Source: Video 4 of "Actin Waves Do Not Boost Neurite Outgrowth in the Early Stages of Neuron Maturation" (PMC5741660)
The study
The authors film cultured hippocampal neurons from newborn Wistar rats during the first days in culture. They study actin waves, growth cone-like structures described earlier on neurites, and ask what they do and what controls them.

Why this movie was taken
Most of the study's movies use the actin label mCherry-LifeAct, which can bundle actin filaments. This is a labelling control: DIV1 (one day in vitro) neurons are stained with Vybrant DiI, a membrane dye, so brightness reports membrane and not actin. No drug is mentioned. Widefield fluorescence, greyscale, four separate fields in white boxes, with one shared clock (h:min) running from 00:00 to 06:00. The legend says one image every 5 min, which may not fit the number of distinct frames. The printed scale bar is 20 µm; the legend says 100.

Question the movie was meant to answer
Can actin waves be seen in neurons carrying only a membrane dye, and if so, where, how often and how do they move?

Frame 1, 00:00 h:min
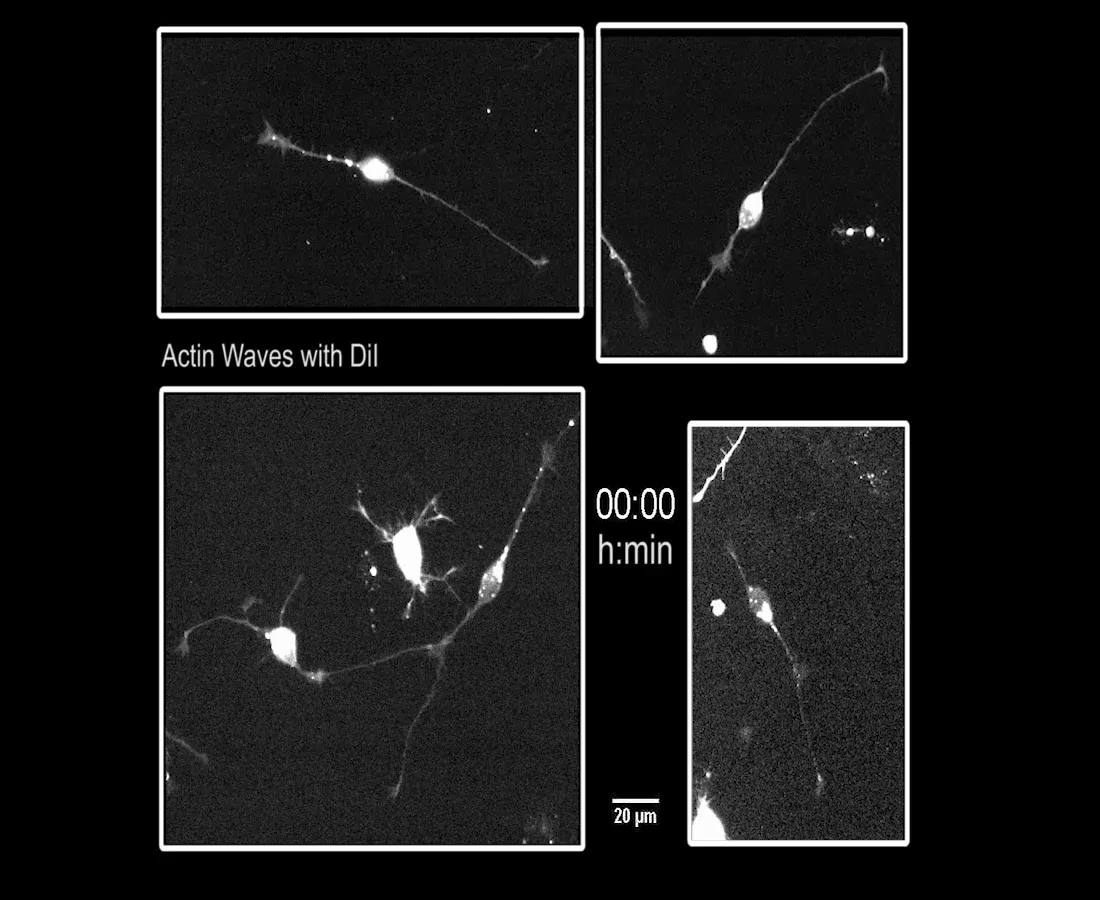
These are young hippocampal neurons at the stage when a cell body has put out several neurites and one is usually becoming the axon. Each neurite normally ends in a growth cone, where actin polymerisation pushes out flat lamellipodia and thin filopodia while microtubules fill the shaft behind. In earlier work, similar actin-rich structures also arose near the cell body and travelled along the shaft toward the tip at a few micrometres per minute or less, widening the neurite as they passed. Because LifeAct can bundle filaments, the test here is whether these waves occur without it. DiI shows only the membrane, so a wave must appear as a moving, fringed widening, with actin inferred.

The cells are already polarised in shape, several with one long thin neurite opposite a shorter one. The upper right neuron carries the best candidate: a spiky, fan-like expansion partway along its short neurite, with thin shaft continuing beyond it. The lower right neuron has a fainter mid-shaft swelling, and in the lower left field a veil spreads just short of a neurite's end. Compact bright dots in somata and shafts are probably internalised, dye-laden vesicles. One frame cannot separate waves from stationary swellings or nascent branches; travel along the shaft will decide.

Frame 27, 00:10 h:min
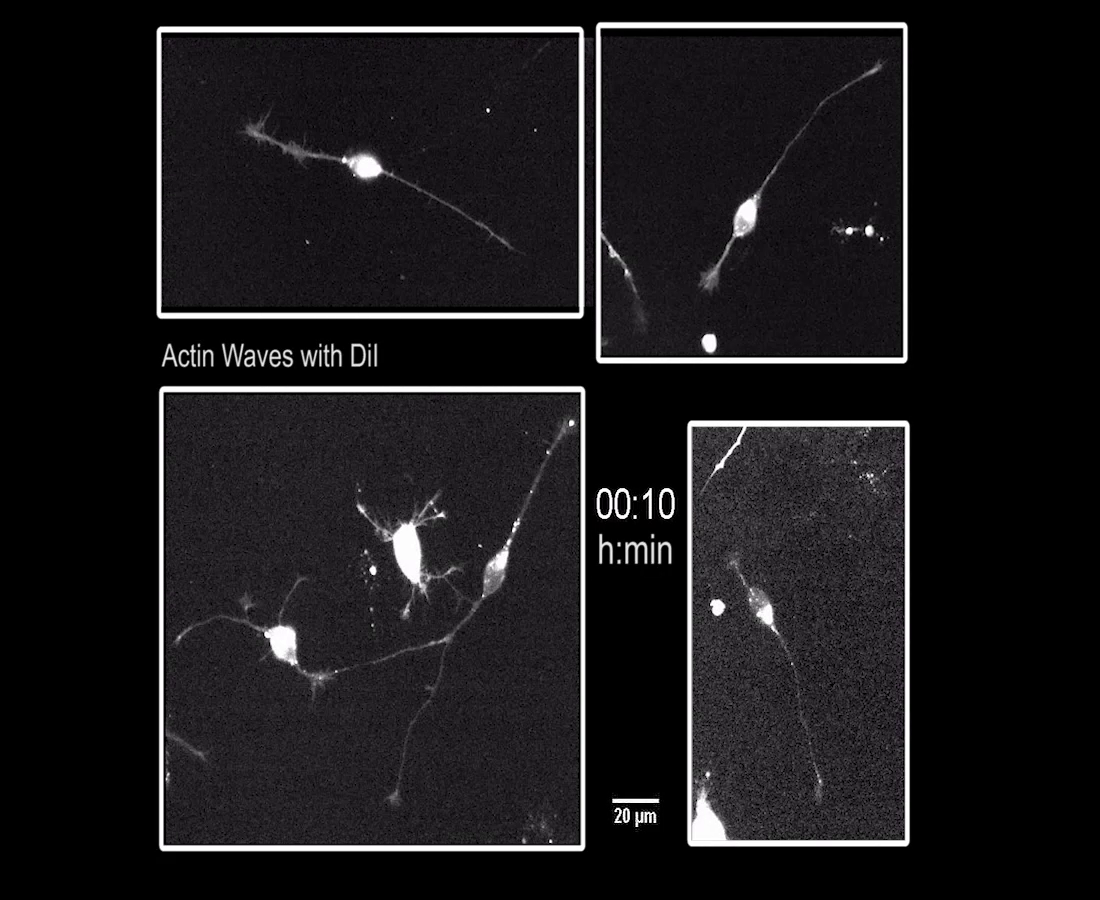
The first travelling waves now show without any actin label. In the lower left field, the veil on the upper neuron's ascending neurite advanced away from the soma in both five-minute steps and reached the tip, about 14 µm in 10 min by the printed bar, or roughly 1.4 µm/min. The upper right fan moved about 10 µm distally and now forms the neurite's end. The thin shaft beyond it was gone by 00:05, so the tip probably withdrew as the fan approached, and the two met. These speeds fit actin-driven protrusion, though DiI shows only the membrane.

The lower right swelling faded without visible travel, so it remains unproven. The upper left neuron pulled back its long neurite by about 11 µm, losing the small growth cone, while its opposite growth cone advanced and a fringed swelling appeared behind it. That may be a new wave or part of the cone left behind. The soma shifted toward that side, perhaps under unequal tension.

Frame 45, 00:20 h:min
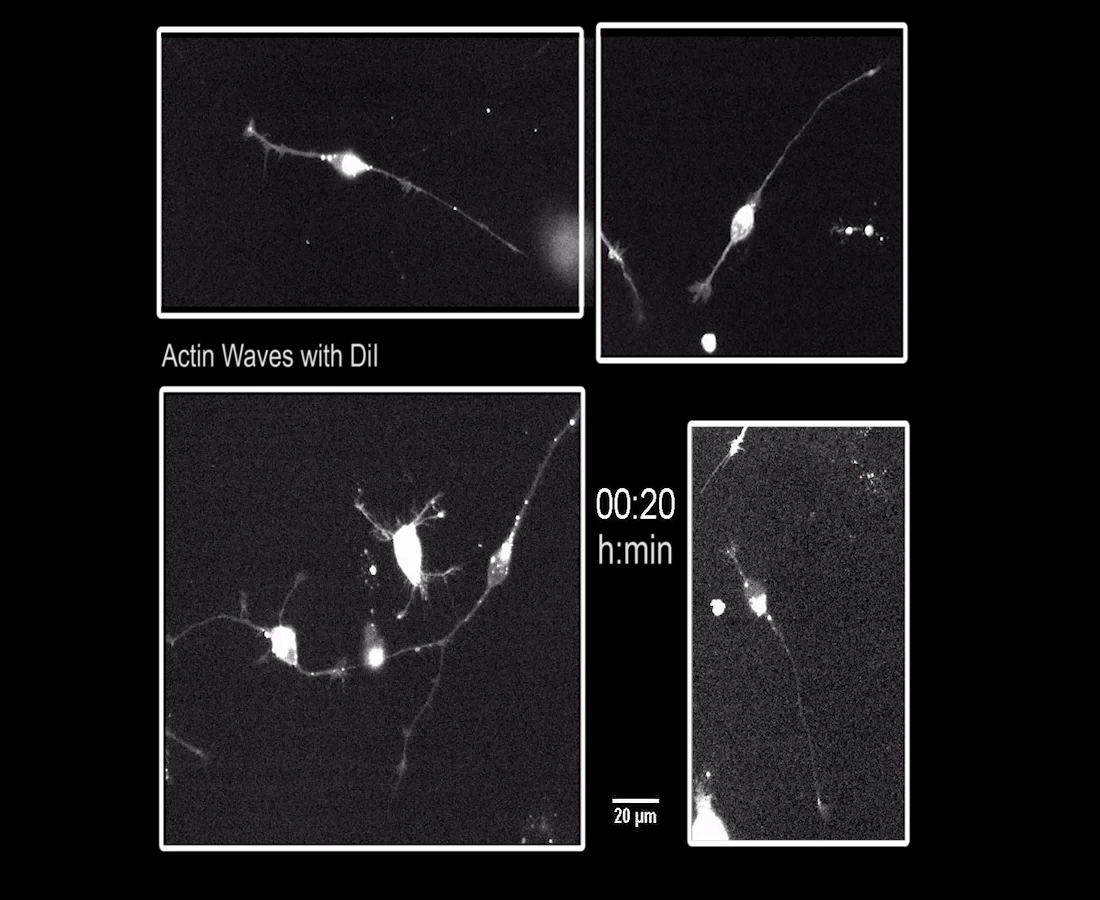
Waves keep arising without an actin label, and one may have just started near a soma. In the upper left field, a few fine spikes stood near the base of the long neurite at 00:15; by 00:20 a fringed widening sits about 8 µm farther out. If these are the same structure, it moves at about 1.6 µm/min. Behind the opposite growth cone, the fringed region spread toward the cone and thinned, which favours a wave, while the cone shrank and the soma shifted further that way.

A clearer case is the spiky widening on the left neuron of the lower left field, which travelled about 9 µm away from its soma in 10 min. The bright body farther along this process appeared suddenly and is probably drifting material.

In the same field, the ascending neurite that received a wave now extends past the field edge, its soma has followed, and its descending branch pulled back about 13 µm, leaving a faint thread. Wave arrival may thus feed growth on one side while tension or competition for material shortens the other, though one case cannot show cause.

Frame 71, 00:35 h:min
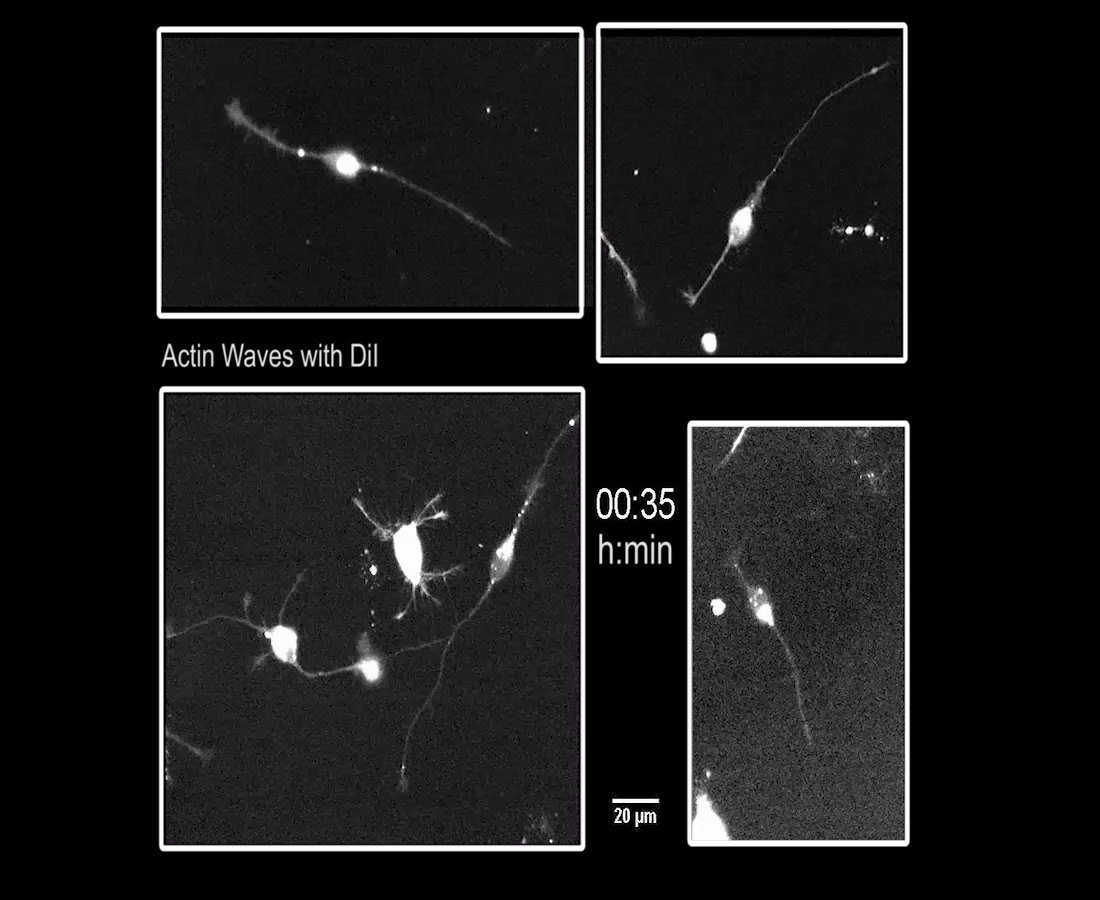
Waves are now starting beside somata and arriving at tips, so they recur in membrane-labelled neurons. On the ascending neurite in the lower left field, a second fringed widening stood near the soma at 00:30 and had moved about 9 µm outward by 00:35, roughly 1.7 µm/min. In the upper right neuron, spikes at the base of the long neurite became a widening slightly farther out, probably a new wave; its opposite growth cone meanwhile narrowed and re-formed as a small fork.

The upper left neuron shows a likely arrival: its tip broadened and advanced about 11 µm as the fringes behind it merged forward. The suspected wave on its long neurite faded, weakening that earlier call.

In the lower right neuron, a swelling appeared near the soma at 00:25, then the neurite tip withdrew about 29 µm by 00:35 and lost its growth cone. Earlier studies describe tips retracting while a wave approaches, perhaps through actomyosin tension, but here the swelling became hard to follow, so the link is tentative.

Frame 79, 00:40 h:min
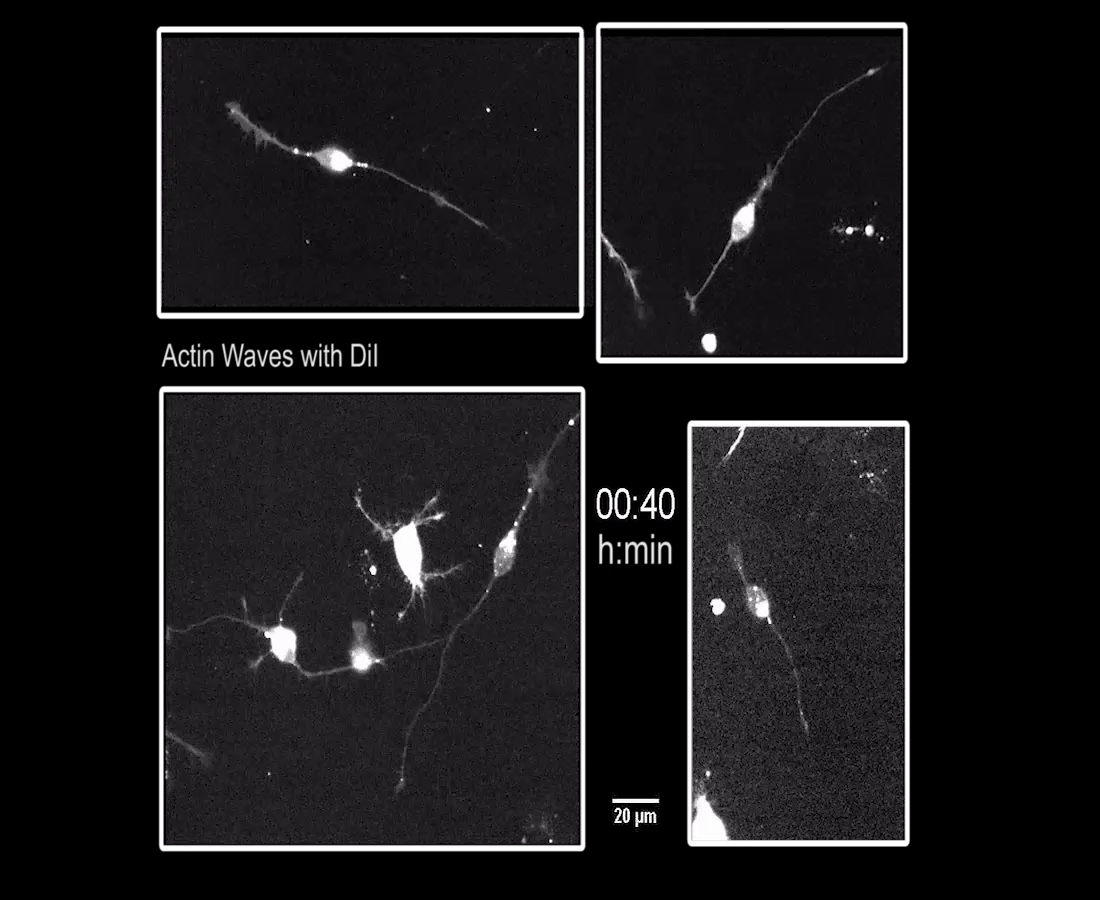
Two waves are now clearly travelling out from somata. In the upper right neuron, the widening at the base of the long neurite has grown spikes and moved about 7 µm outward, roughly 1.4 µm/min, confirming the suspected new wave. On the ascending neurite in the lower left field, the second wave advanced about 6 µm and flared into a broader fringe, probably through renewed actin-driven protrusion.

In the upper left neuron, a small swelling sits about 48 µm along the long neurite. That is near where a wave starting around 00:15 would be at 1.6 µm/min, so I dismissed the earlier candidate too soon; softer focus at 00:35 could have hidden it. Its tip pulled back about 13 µm, while the soma shifted about 5 µm toward the opposite, fringed neurite, so tension across the cell may be unequal.

The lower right neuron likewise widened its short neurite's end while its long tip withdrew another 4 µm or so, though no wave is evident there.

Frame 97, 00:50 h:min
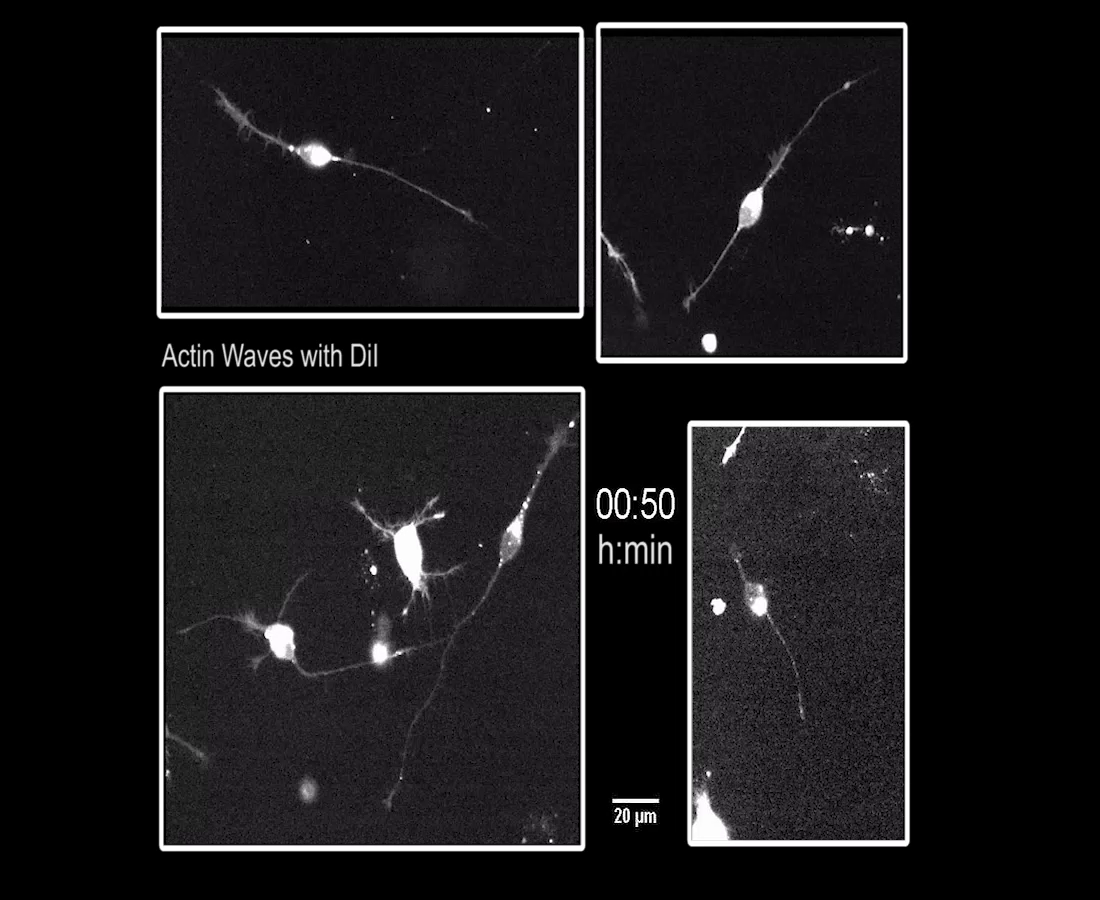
Waves and tips are now converging in several neurites. In the upper right neuron, the wave moved about 11 µm outward while the end of the same neurite drew back about 12 µm, leaving a thin thread. Its soma shifted about 6 µm the same way, so the wave gained only about 5 µm on the cell body. In the upper left neuron, the swelling advanced roughly 14 µm as the tip retracted about 10 µm, and one widening now ends the neurite. This looks like an arrival, although a retraction bulb would look similar.

The second wave on the lower left ascending neurite moved about 17 µm (1.7 µm/min), and its soma followed. Its descending neurite regrew about 9 µm, so simple competition does not hold throughout.

The left neuron in that field has opened a spiky fan at the base of its long process, probably a new wave, while that tip drew back into view. Tension transmitted along the shaft could link the two. The lower right tip also shortened, without a visible wave.

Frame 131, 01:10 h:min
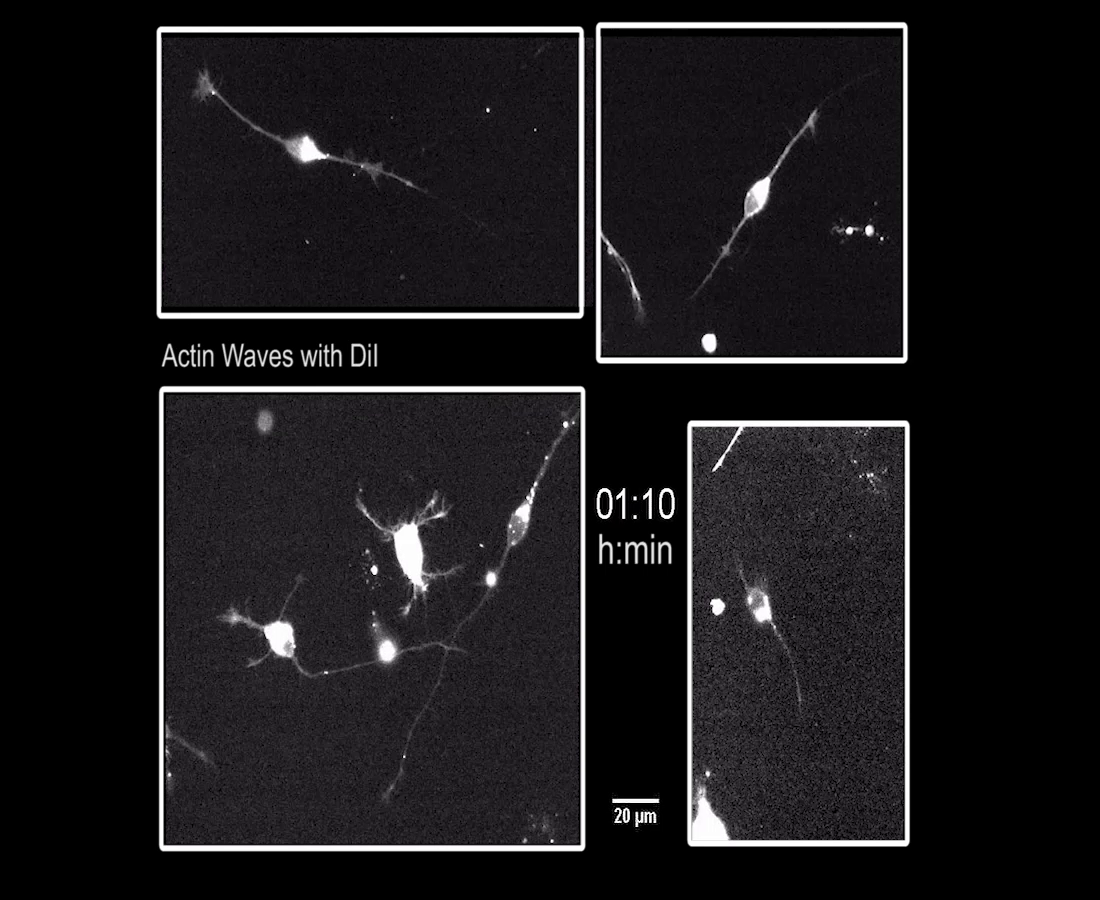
Fresh waves are leaving somata while older ones merge with tips. In the upper right neuron, the wave travelled about 22 µm outward at roughly 1.1 µm/min; the tip swelling withdrew to meet it, and the fan now ends the neurite, with only a faint thread beyond. As that wave arrived, the opposite growth cone narrowed and a spiked widening, probably a new wave, appeared on its shaft.

The upper left neuron launched a fringed widening near its soma that gained about 7 µm in the last 5 min, while its tip withdrew roughly 15 µm. The merger suggested there at 00:50 therefore brought no lasting extension, and may have been a retraction bulb. Fringes on its other neurite gathered into a compact growth cone.

In the lower left field, the left neuron's fan became a process end as the tip retracted. On its opposite process a widening moved outward and opened into a small fork past the crossing neurite, so arrival can accompany growth. The ascending wave left the field, and its soma followed about 10 µm, consistent with forward traction.

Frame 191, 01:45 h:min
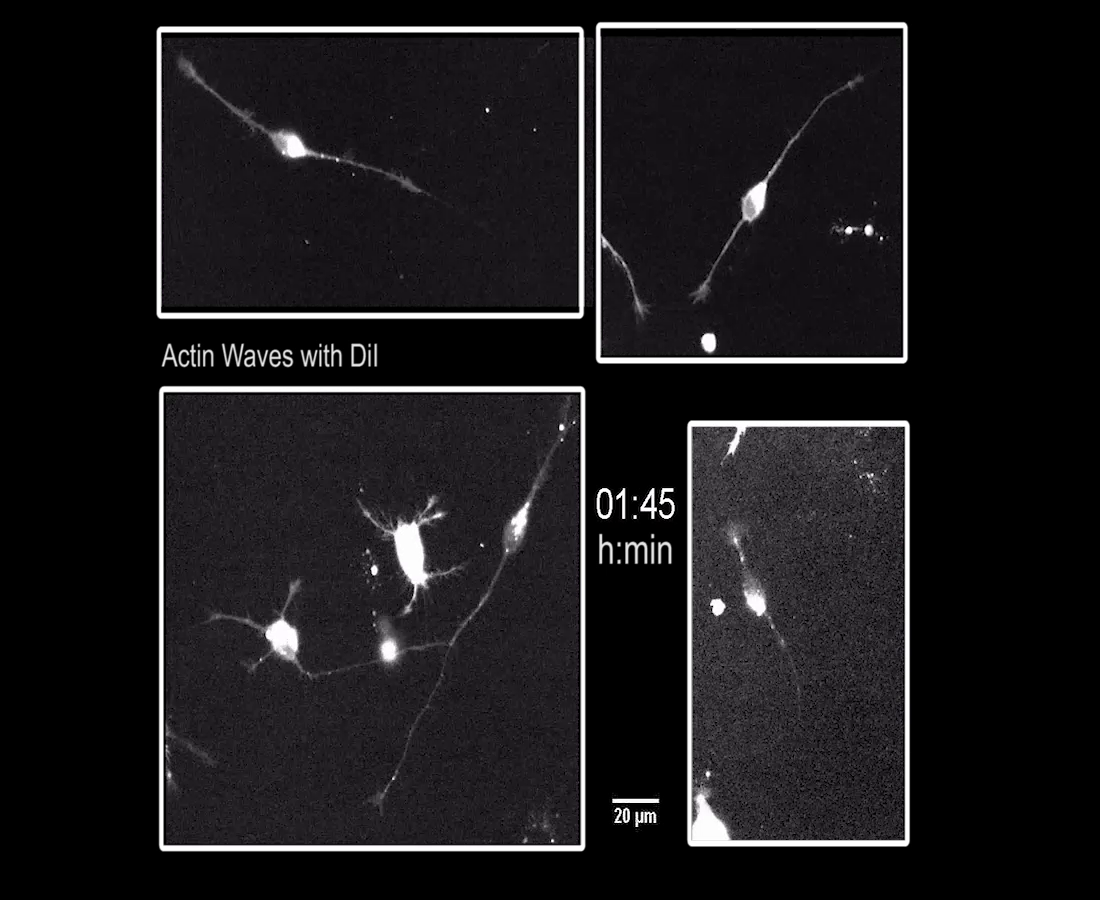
Wave arrival is now followed by tip growth in several neurites. In the upper right neuron, the short neurite's tip withdrew about 17 µm to meet its wave by 01:20, and the merged growth cone then advanced about 14 µm. The opposite fan, now its neurite's end, pushed on about 28 µm at a slower 0.8 µm/min. Waves probably renew the protrusive machinery at the tip, though recovery from retraction would look similar.

The lower right neuron supplies its clearest case so far: a fan opened beside the soma by 01:20 and moved about 17 µm out, drawing a shaft behind it.

In the lower left field, a spiky widening travelled down the descending neurite at about 1.3 µm/min until 01:30, then lost definition near the crossing, so not every wave visibly reaches a tip.

The upper left neuron's wave merged with its long neurite's tip without lengthening it. On its other neurite, a fringed widening seen partway along at 01:25 ran outward at roughly 2 µm/min and reached the growth cone by 01:40, which flared. That cone gained about 11 µm over the interval, its soma followed about 7 µm, and new fringes opened near the soma by 01:45.

